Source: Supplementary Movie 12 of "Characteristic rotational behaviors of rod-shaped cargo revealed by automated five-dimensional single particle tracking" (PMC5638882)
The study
The authors follow single transferrin-coated gold nanorods in living A549 human lung cancer cells, measuring x, y, z position and two orientation angles, from the cell surface through uptake and afterwards.

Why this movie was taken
It is a further example of a nanorod inside an intracellular vesicle. It was filmed by parallax-DIC microscopy, label-free and in greyscale. A wedge prism splits the light, so the same cell area appears twice, in the upper and lower halves of the frame, and each object has two images. The distance between them reports height relative to focus. Automatic feedback moves the objective to keep the target rod in focus, so background focus may shift. A nanorod appears as a small bright, dark or half-bright/half-dark spot depending on its orientation; cell features also give DIC contrast. Rods are typically 40 × 80 nm. Most tracking used 33 ms exposures, but this movie's frame interval and scale are not stated. No clock is visible.

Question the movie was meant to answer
How do the position and orientation of a nanorod-containing vesicle change over time inside the cell?

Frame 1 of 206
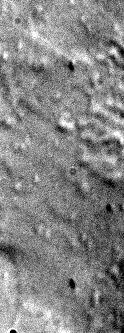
An A549 lung cancer cell takes up transferrin-coated gold by the route it uses to import iron: transferrin receptors bind the coat, and in other work clathrin-coated pits carry such cargo into early endosomes. From there, vesicles are typically pulled along microtubules by dynein toward the cell centre and by kinesin toward the periphery, with pauses when motors detach, compete or meet actin and other organelles. A rod held by several receptors, or wedged against the membrane, turns with its vesicle, so its orientation can report vesicle rotation as well as transport. The experiment asks how those two motions relate once the rod is inside.

The probable target is the compact, uniformly dark spot that recurs as a matching spot in the second view of the same cytoplasm; its vesicle membrane is not resolved, so the intracellular location rests on the authors' description. The carrier lies in fairly smooth cytoplasm beside a crowded zone of granules and ridges, probably organelles and other vesicles that could supply tracks or obstacles. The rod is dark in both views, giving a starting orientation state, but one frame cannot show whether the vesicle is being hauled, tethered or jiggling in place.

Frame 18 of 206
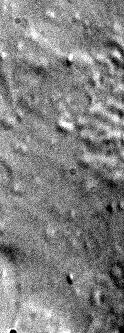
The rod flips back and forth several times while its vesicle makes only a short shift. It is dark through frame 5 and bright in both views at frame 7, but is mostly dark again at frame 8 and half-dark at frame 11. Only from frame 12 does the bright state last, until a dark edge returns at frame 17 and the rod is half-bright, half-dark in both views at frame 18. A second dark particle elsewhere in the cell, probably another rod, does not flip, so a global focus or illumination change is unlikely.

The displacement, about half the spot's length toward the nearby linear ridge, accumulates mainly between frames 7 and 17. The spacing between the two views barely changes, giving no sign of a large height change.

Returning to the dark state within single frames fits a vesicle rocking on a loose hold better than one smooth turn; probably motors or tethers were rebinding before a brief tug. A rod slipping on its receptors inside a still vesicle would look the same here, although in other work transferrin-coated rods were tightly enclosed by the endosome membrane, so rod turning was taken as endosome turning (PMC11304332). A short shift does not establish directed transport.

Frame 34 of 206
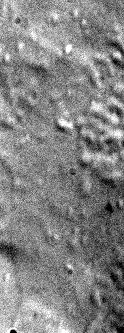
The vesicle now makes its clearest translocation so far, and the rod reorients before it leaves. Through frame 25 the vesicle stays almost in place with a large dark half, strongest in the lower view. By frame 26 the upper view has swung toward bright, while the lower stays mostly dark through frame 28, brightens at frames 29–30, and darkens again at 31–32. The vesicle advances in two small steps, one by frame 29 and another between frames 31 and 34, with a near-pause between. The total is a little under one spot length, while the cytoplasm and the other dark particle stay put, so stage drift is not the cause.

The path runs onto the linear ridge at an angle, so the ridge is unlikely to be its track. Probably the vesicle swivelled while motors re-engaged, then was pulled along an unseen filament, briefly stalling at the pause. Release from a tether, or cytoplasmic jostling, remains possible. The spacing between views changes little, giving no sign of a large height change; the rod's unequal brightness in them could reflect tilt or focus.

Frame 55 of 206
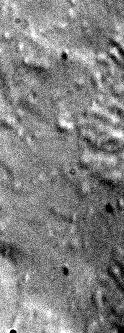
The rod turns back and forth while its vesicle largely stalls, and a small advance is quickly given back. In the upper view it goes from bright at frame 34 to dark by frame 40, is faint and mixed through 46, bright at frames 47–51, and dark again by 53–55; the lower view follows but stays darker, with its own bright phase centred on frames 48–50. That repeated mismatch suggests the rod is tilted out of the focal plane, though a focus offset is possible.

Bright and dark lobes sit side by side, so each swap shifts the spot without transport. Comparing like lobes, the vesicle barely moves through frame 48, advances about a third of a spot length by frame 49, then falls back roughly half a spot length by frame 55. This returns it close to where it was at frame 41. The other dark particle stays dark and in place.

Probably the stalled vesicle rocked on a few motors or tethers, then was tugged and recoiled as the pull failed, or was pulled back by opposing motors. The rod could also be turning inside the vesicle. The views are slightly closer at frame 55 than at frame 41, which only hints at a height change.

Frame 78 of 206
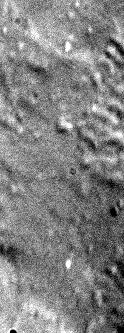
The vesicle recovers the ground it lost and edges forward again, in the direction of its earlier advance; as before, the rod reorients first. The rod is dark in both views through frame 61, then flips in a single frame: at 62 the lower view is fully bright and the upper half-bright. Through frame 70 the lower view stays mostly bright and the upper mixed, with almost no transport. Between frames 70 and 75 the vesicle advances by a third to half a spot length, to the far edge of the linear ridge. The lower image overshoots at frame 73, nearly vanishes at 74 and again at 76, then settles back slightly, and both views are bright by frame 78.

Probably the stalled vesicle swivelled as motors or tethers exchanged, then was pulled on; the small settling could be recoil. A rod turning inside its vesicle remains possible. The fading suggests out-of-plane tilt or a brief height excursion before refocusing, and the views close by about a quarter spot length across the move, a tentative hint of height change.

The other dark particle, previously still, drifts by more than half a spot length in a different direction while the surrounding ridges hold, so stage drift does not explain either motion.

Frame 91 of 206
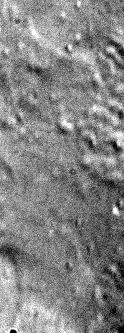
The vesicle has stalled beside the linear ridge, and the rod turns almost in place. Both images stay within a fraction of a spot length, and their spacing hardly changes, giving no sign of height change. The rod is bright through frame 83, goes briefly dark at 84, returns to bright at 85–86, then fades by frame 88. By frame 89 it has a dark edge in the upper view while the lower image nearly vanishes, and by frame 91 it is half-bright, half-dark above and weakly dark below.

Meanwhile a small granule slides past about one spot length away, on the side away from the ridge, moving toward the crowded organelle zone. The cytoplasm here therefore still lets organelles move, so the vesicle is probably held by its own motors or tethers, which let it swivel; contact with that granule could also obstruct it. The rod slipping on its receptors would look the same. The unequal views again suggest out-of-plane tilt or defocus.

The other dark particle, which lies well beyond the ridge, flickers to bright at frames 79–81, is dark again at 84, and is steadily bright from 85 while the target fades. It is probably a second rod turning independently, although both darken together at frame 84.

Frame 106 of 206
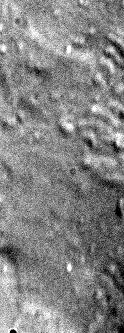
The vesicle remains stalled beside the linear ridge while its rod swings through both contrast extremes. The rod, mixed and faint at frame 91, is dark in both views by frame 93. By frame 96 it is half-bright, half-dark above but still mostly dark below, and by frame 99 it is bright in both. It then stays bright, dimming in the lower view around frames 101–103 before recovering by frame 106. The vesicle shifts only a fraction of a spot length and slips back, with little change in view spacing, so there is again no sign of net transport or a large height change.

This weakens the idea that turning reliably heralds a step. Probably the vesicle pivots on a loose tether or few motors, then is held more firmly by additional contacts; a rod rebinding receptors inside the vesicle is equally possible.

The neighbouring particle flips from bright to dark between frames 93 and 96, then stays dark, supporting independent rotation.

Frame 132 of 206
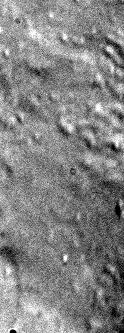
The vesicle breaks its stall and moves about one spot length away from the linear ridge, in two small steps with a near-pause between. The rod turns first, from bright at frame 106 to half-dark by 107–110 and dark in both views by frame 112, with little displacement. The vesicle then steps by frame 116 and creeps only slightly through frame 123 while the rod stays mixed. By frame 128 it has moved again and the rod is bright below, though still two-lobed above; both position and orientation then nearly hold. The ridge keeps its place, so stage drift is not the cause. The granule that came alongside stays behind as the vesicle leaves, so the two are not being carried together.

Probably the vesicle swivelled as a tether loosened and motors engaged, then was pulled in two short runs. Tether recoil, or a rod turning inside its vesicle, remains possible. Turning precedes movement again, though the previous stall shows it is not sufficient.

Between bright lobes the views separate by roughly half a spot length, but between dark lobes they barely change, so the hint of a height change is weak.

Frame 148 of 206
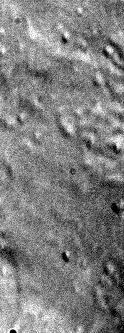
The vesicle stalls again after its two-step advance, while the rod swings through a large angle almost in place. The rod, bright at frame 132, is mostly dark with a small bright edge by frame 135. The bright lobe strengthens by frame 137, shrinks by frame 140, is essentially gone at frames 143–145, then reappears by frame 148. So one abrupt turn is followed by a smaller rocking about a mostly dark orientation.

Comparing dark lobes, the vesicle slips back slightly, shifts about a third of a spot length between frames 137 and 140, then only jitters. View spacing is steady from frame 135, so there is no sign of further height change, and the two views change together, making this easier to read as rotation than the earlier mismatches.

Probably the motors that pulled it stalled or let go, leaving the vesicle pivoting on a few contacts that limit how far it swings. A rod rocking on its receptors inside a stationary vesicle fits equally well. Again, a large turn brings no comparable transport.

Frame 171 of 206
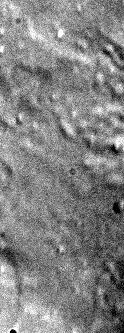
The vesicle creeps further from the crowded organelle zone while the rod turns from mostly dark to bright, then probably tips out of plane. A shift of roughly a quarter spot length comes first, by frame 152, with the rod still dark. The rod then turns: it is mixed at frames 153–156 and fully bright below at frame 157. From frame 159 the lower image shrinks to a faint two-lobed spot, nearly disappears at 166–170, and begins to return at 171, while the upper stays mainly bright, with a dark edge that is strong at 161 and gone by about 167. Comparing bright lobes, the vesicle drifts slightly further, mostly by frame 163, then jitters; the total is a little over half a spot length, with no long run.

Probably a few motors or a loose tether gave way, letting the vesicle creep and swivel into a tilted position. The rod settling on its receptors within the vesicle fits too. Here a small shift precedes the main turn, further weakening turning as a consistent forerunner of transport.

The views close by about a quarter spot length, possibly a partial height change, though the faint lower image makes this uncertain; defocus could also contribute to the mismatch. The same second dark particle stays dark throughout, arguing against a shared illumination change.

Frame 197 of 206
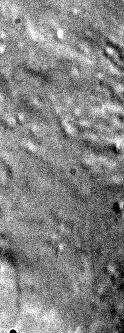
The vesicle stays stalled while the rod rocks within a limited range instead of swinging between extremes. Its upper image remains in place to within a fraction of a spot length and never turns dark. The lower one is bright at frame 174, gains a dark edge at 175, fades through 178–183, brightens strongly at 184, almost vanishes at 188, then is clearly bright through 190–196 before fading again at 197. The upper image also strengthens at 184 and weakens at 188. This shared change favours the rod repeatedly tipping out of plane and back, although brief defocus could contribute.

Probably several tethers or opposing motors hold the vesicle while letting it wobble; a rod shifting on its receptors inside a fixed vesicle would look the same. The views end roughly a fifth of a spot length closer, a tentative hint of height change. A granule in the crowded zone gains contrast by 193 as the linear ridge softens by 197, which could be organelle movement or refocusing.

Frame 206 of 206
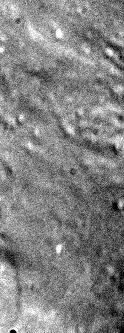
The vesicle ends the movie still stalled, while the rod makes one quick reorientation and then settles. At frame 198 both views gain a dark edge; the lower image then brightens at 199, is strongly bright by frame 200 and stays so through 206, with only mild dimming around 203. The upper image stays mainly bright throughout, and both positions hold to within a fraction of a spot length. The two views now agree, as expected if the rod tipped back from its out-of-plane tilt, though refocusing could contribute. View spacing changes too little to suggest a height change.

Probably one contact released and the vesicle swung to a new resting angle on its remaining tethers or motors; a rod rebinding receptors inside it would look the same. The second dark particle stays dark beside its bright companion spot through this turn, so the two do not turn together and illumination did not change.

Across the movie, short back-and-forth steps alternate with stalls full of turning, so rotation and transport are only loosely coupled.

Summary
In A549 cells, transferrin receptors are known to carry coated cargo into endosomes, which dynein and kinesin haul along microtubules. The rod's presence in a vesicle rests on the authors' description, since no membrane, motor or track is resolved here.

The carrier moved in short steps, each about one spot length or less, separated by long stalls. The rod flickered between dark and bright over frames 6–12, and the vesicle advanced clearly in frames 26–34. It stepped on and fell back over frames 48–55, regained that ground by frame 75 after the rod flipped at frame 62, then stalled beside the linear ridge to frame 106, with large turns at frames 84 and 93–99. Two more small steps came by frames 116 and 128, then mostly pivoting, slow creep and rocking, and a last quick turn at frames 198–200.

Allowing for contrast-lobe changes, the vesicle ended a little over three spot lengths from its start, across the ridge. Probably, changing motors and tethers alternately pulled, held and released it.

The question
The movie answers this partly. The vesicle's lateral position changes intermittently, with steps at frames 26–34, 70–75 and 112–128 and stalls at frames 75–106 and 175–206. The rod reorients during both phases. Turning sometimes precedes a step (frames 26–29, 62–75, 107–116), but large turns also occur without transport (frames 84, 93–99, 132–148), and one small shift came first (frame 152). Rotation and transport are therefore only loosely coupled. In other work, endosomes carrying transferrin-coated rods also turned in discontinuous jumps during both pauses and runs (PMC11304332).

Rod rotation cannot be separated from vesicle rotation here, although those rods were tightly enclosed by the endosome membrane (PMC11304332), and contrast gives no measured angles. Height is unresolved. The spacing between bright lobes widens by about half a spot length near frame 128 and closes again by the end; in the authors' stationary-rod control, a 0.8 µm focus sweep changes spacing by about one spot length. A few hundred nanometres of height change is therefore possible, but the dark lobes show much less, and focus feedback would hide real excursions unless objective positions are known. Without a frame interval or scale, no speeds follow.

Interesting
1. Stalls differ. The rod swings through both contrast extremes at frames 93–99 but rocks within a narrower range at frames 175–197. The vesicle may gain tethers or opposing motors, or the rod may bind more receptors. The difference is moderately sure, the cause unsure. Test: compare angular ranges after dynein or kinesin inhibition, and with altered transferrin density.

2. Net movement carries the vesicle across the ridge despite pauses and reversals, and while it was stalled a small granule slid past about one spot length away in another direction (frames 68–98). The cytoplasm was therefore not frozen, so the stall is probably the vesicle's own anchoring, or contact with the granule. The movements are fairly sure, the cause weak from one vesicle. In Rab6A vesicles, pauses were found to be motor-engaged rather than detached (PMC12937800). Test: label microtubules and their polarity, track many vesicles, and repeat with nocodazole.

3. A second particle well beyond the ridge, probably another rod, flickers at frames 79–85 and turns dark at frame 95, and drifts in another direction. Its long states do not follow the target's, which suggests local control rather than shared cytoplasmic flow, although both darken at frame 84. Independence is fairly sure, rod identity less so, because it falls within only one view. Test: track several confirmed rods simultaneously and cross-correlate their steps and turns, with endosome markers.

